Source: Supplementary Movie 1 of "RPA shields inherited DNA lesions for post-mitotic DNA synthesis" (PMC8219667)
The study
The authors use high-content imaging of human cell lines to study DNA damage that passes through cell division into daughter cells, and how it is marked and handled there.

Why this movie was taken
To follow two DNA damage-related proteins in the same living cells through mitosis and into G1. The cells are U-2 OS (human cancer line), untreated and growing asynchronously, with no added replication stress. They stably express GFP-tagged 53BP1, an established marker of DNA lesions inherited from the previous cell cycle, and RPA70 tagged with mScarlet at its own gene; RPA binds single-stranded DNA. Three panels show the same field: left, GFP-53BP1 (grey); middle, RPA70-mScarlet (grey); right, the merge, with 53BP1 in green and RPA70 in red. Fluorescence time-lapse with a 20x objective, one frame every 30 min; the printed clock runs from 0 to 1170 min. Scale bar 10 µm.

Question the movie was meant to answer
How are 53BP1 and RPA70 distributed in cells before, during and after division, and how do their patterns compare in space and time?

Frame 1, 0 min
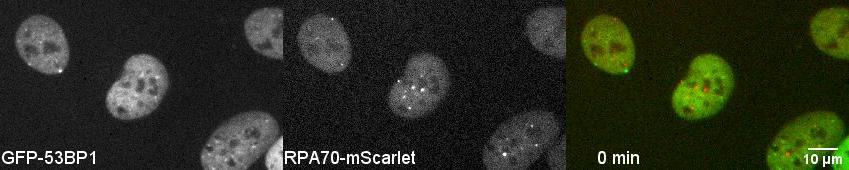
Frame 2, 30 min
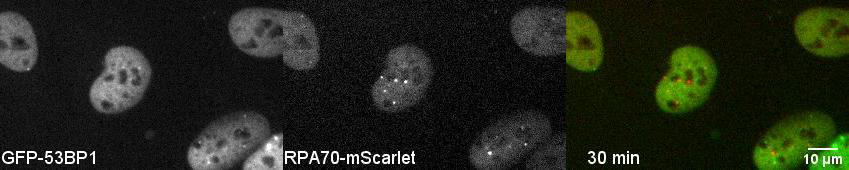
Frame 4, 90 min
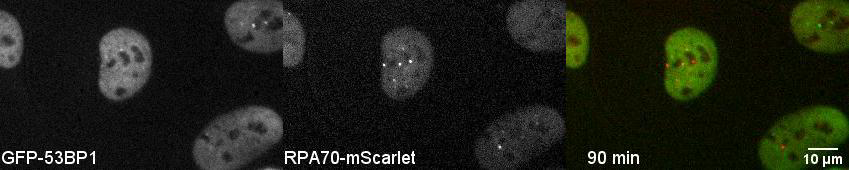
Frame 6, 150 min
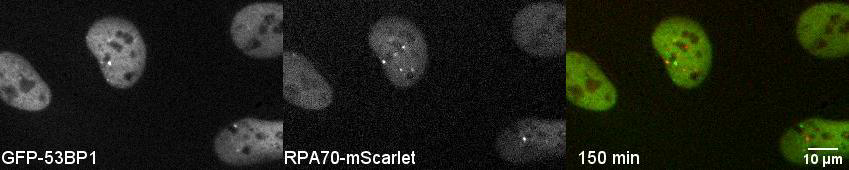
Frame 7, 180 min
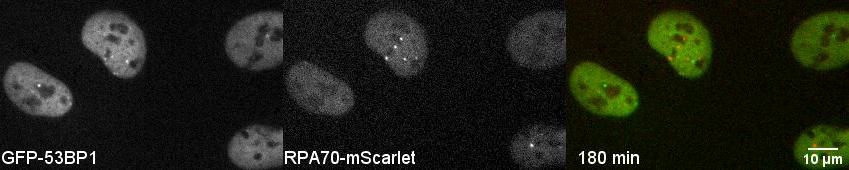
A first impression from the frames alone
RPA foci before mitosis do not predict 53BP1 bodies after it; the order looks inverted. Seen: the upper and elongated neighbours show no clear lasting RPA focus before division (0-300 min), yet their daughters build the earliest, brightest and most numerous 53BP1 bodies (390-720 min). The lower neighbour keeps one dominant RPA focus, and its daughters show modest 53BP1 spots. The central cell keeps about five RPA foci for 7 h, yet its daughters start with weak or no 53BP1 spots and show a bright body only at about 570 min. Known: 53BP1 bodies in G1 mark under-replicated DNA passed through mitosis. Inference: RPA-coated sites and the lesions that become 53BP1 bodies may come from different sources, or an RPA-bound lesion may be processed before or in mitosis so that no body forms. This differs from lack of overlap, because it concerns whole-cell burden across a generation. It rests on only four mothers, some partly out of the field.

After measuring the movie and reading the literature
No proven inverse link across cell division
Mother cells with more RPA spots seemed to have daughters with later and fewer 53BP1 bodies, but in the only two families that could be scored the delay largely disappears once cells are lined up by division time, and the remaining difference in amount is too small a sample to test.

The decisive test, many tracked mother-daughter families in z-stacks, cannot be run here: 2 of 4 families are scorable, and the only other movie has no 53BP1 channel. The question is whether a mother's RPA-coated single-stranded DNA foretells how many 53BP1 bodies her daughters make.

Seen in the mothers: the upper one has no RPA focus in 7 of 7 frames, the elongated one or two weak transient ones, the lower one dominant focus, and the central one four to five fading to two or three before division. Synthetic spots of the central cell's usual brightness were recovered in every trial in the RPA-poor nuclei, but dim ones mostly were not.

Seen in the daughters: the upper pair divides about 150 min before the central pair. Measured from division, 53BP1 signal passes the same level at +120 and +150 min in the upper daughters and at +120 and +90 min in the central ones, so 2 of 2 central daughters are not late. The paper's own panel of this movie shows a bright body at M+2h. Against this, the first faint spot is one frame earlier in U1, the central pair's early lead rests on C2 alone, and U2 is cut by the edge.

A difference in amount remains and goes the first reader's way. At +180 to +330 min both central daughters lie below both upper ones, about 0.55 as pairs; saturation and edge loss could hide a larger gap. The elongated daughter also has bright bodies but sits under captions and cannot be scored. The lower daughters leave at about two hours, when L2 equals C1. Sisters within the central family differ by more than most between-family differences, and even four mothers in perfect inverse order would be marginal. In RPE1 cells, 41 of 142 mitoses give a focus in just one sister.

Untested is the cause. That RPA sites and 53BP1 bodies differ in source is the paper's conclusion: foci rarely overlap, and RPA marks telomeric single-stranded DNA passed on asymmetrically. Both markers rise together with replication stress at population level, which argues against general antagonism, not against weak competition within a cell. I found no plot pairing maternal RPA with daughter 53BP1; the later U-2 OS lineage study tracks 53BP1 with PCNA in the passages I read.

Verdict: in these four mothers the RPA contrast is real; the timing inversion is a clock-time artefact; the lower burden in one pair against another is seen but anecdotal.

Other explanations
Percentages for 1 and 5 are exclusive alternatives to the best explanation; 2-4 are possible contributors.

1. Real inverse coupling: RPA-marked lesions are processed, or carried on as RPA foci, so fewer 53BP1 bodies form (about 12%). For: burden direction in the two scorable families and in the elongated daughter; C2, which has an RPA focus from its first G1 frame, has the lowest peak of 4 scorable daughters. Against: C2 is also the daughter whose bright body appears first by S>30; both central daughters do form bodies; n=2 families.

2. Cell-cycle phase of mothers (contributes, about 40%): the central and lower mothers' foci fade towards mitosis, so early counts compare different phases. Against: the upper mother lacks foci in 7 of 7 frames, -285 to -45 min, and the order 0, 0-1, 1, 2-3 persists in the last 150 min.

3. Missed foci in RPA-poor mothers (about 10%). For: one displayed plane, poor recovery at amplitude 0.5. Against: full recovery at 1.2 in both nuclei.

4. Expression or bleaching (about 10%): mother GFP is about 75 in upper, about 105 in central; RPA nucleoplasm fell from 63 to 50 (upper) and 82 to 60 (elongated) before division. Against: daughter GFP is similar (about 55-75) and raw peaks keep the direction (13,841 and 12,395 vs 11,490 and 8,894).

5. Positive coupling through shared replication stress (about 5%): not supported here, not excluded by n.

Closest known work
Nearest: PMC8219667 (source, opened): same cells and movie. Same: distinct lesions, separate origins, asymmetric RPA inheritance. Left as new: only the whole-cell comparison of maternal RPA with daughter 53BP1, which 2 scorable families cannot decide.

- PMC12176655 (Nature 2025; passages opened): U-2 OS lineages with tagged 53BP1 and PCNA, heritable damage and sister asymmetry. Same: mother-daughter tracking of 53BP1. Differs: the passages read track PCNA, not RPA.
- PMC5751214 (review, opened): RPA mostly absent from 53BP1 bodies (under 1% after aphidicolin, 7% in untreated HeLa, 30% after partial MCM depletion). Differs: co-localisation, not burden across a generation. The 30% figure shows that some bodies can carry RPA.
- PMC5364389 (passages opened): RPE1 live 53BP1; neither sister has a focus in 67/142 mitoses, both in 34/142, one in 41/142. Shows the natural variability. No RPA in the passages read.
- PMC8230577 (review, passages opened): under-replicated maternal DNA gives daughter 53BP1 bodies; no such pairing in the passages read.
- PMC5047195 and PMC5533606: tried, not available, so not compared.

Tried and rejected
- Late 53BP1 onset in central daughters: rejected at S>30 after alignment; at first detection U1 leads by one frame, within the +/-30 min error.
- RPA-poor mothers simply undetected: mostly rejected by spike-in; not for dim foci.
- Lower daughters truly modest: undecided; lost at about +120/+150 min.
- Scoring the elongated daughter: rejected; captions cover it in both panels and distort its automatic values (mostly 0, but 28 and 101 in two frames).
- Frame 3 53BP1 S=130 for the lower mother: discarded, probably the bright neighbour.
- A check output was cut after frame 20; tracked measurements redone in checks.
- Focus: sharp frame-to-frame drops (U1 +300, C2 +150 to +300) could be focus or real fading; not separable.
- Mothers also show transient 53BP1 spots (upper 0-2, elongated 0-3, central 0-2); these were not counted as inherited bodies.
- Correction to my first draft: nucleoplasmic RPA is not steady before division (falls in upper and elongated mothers).

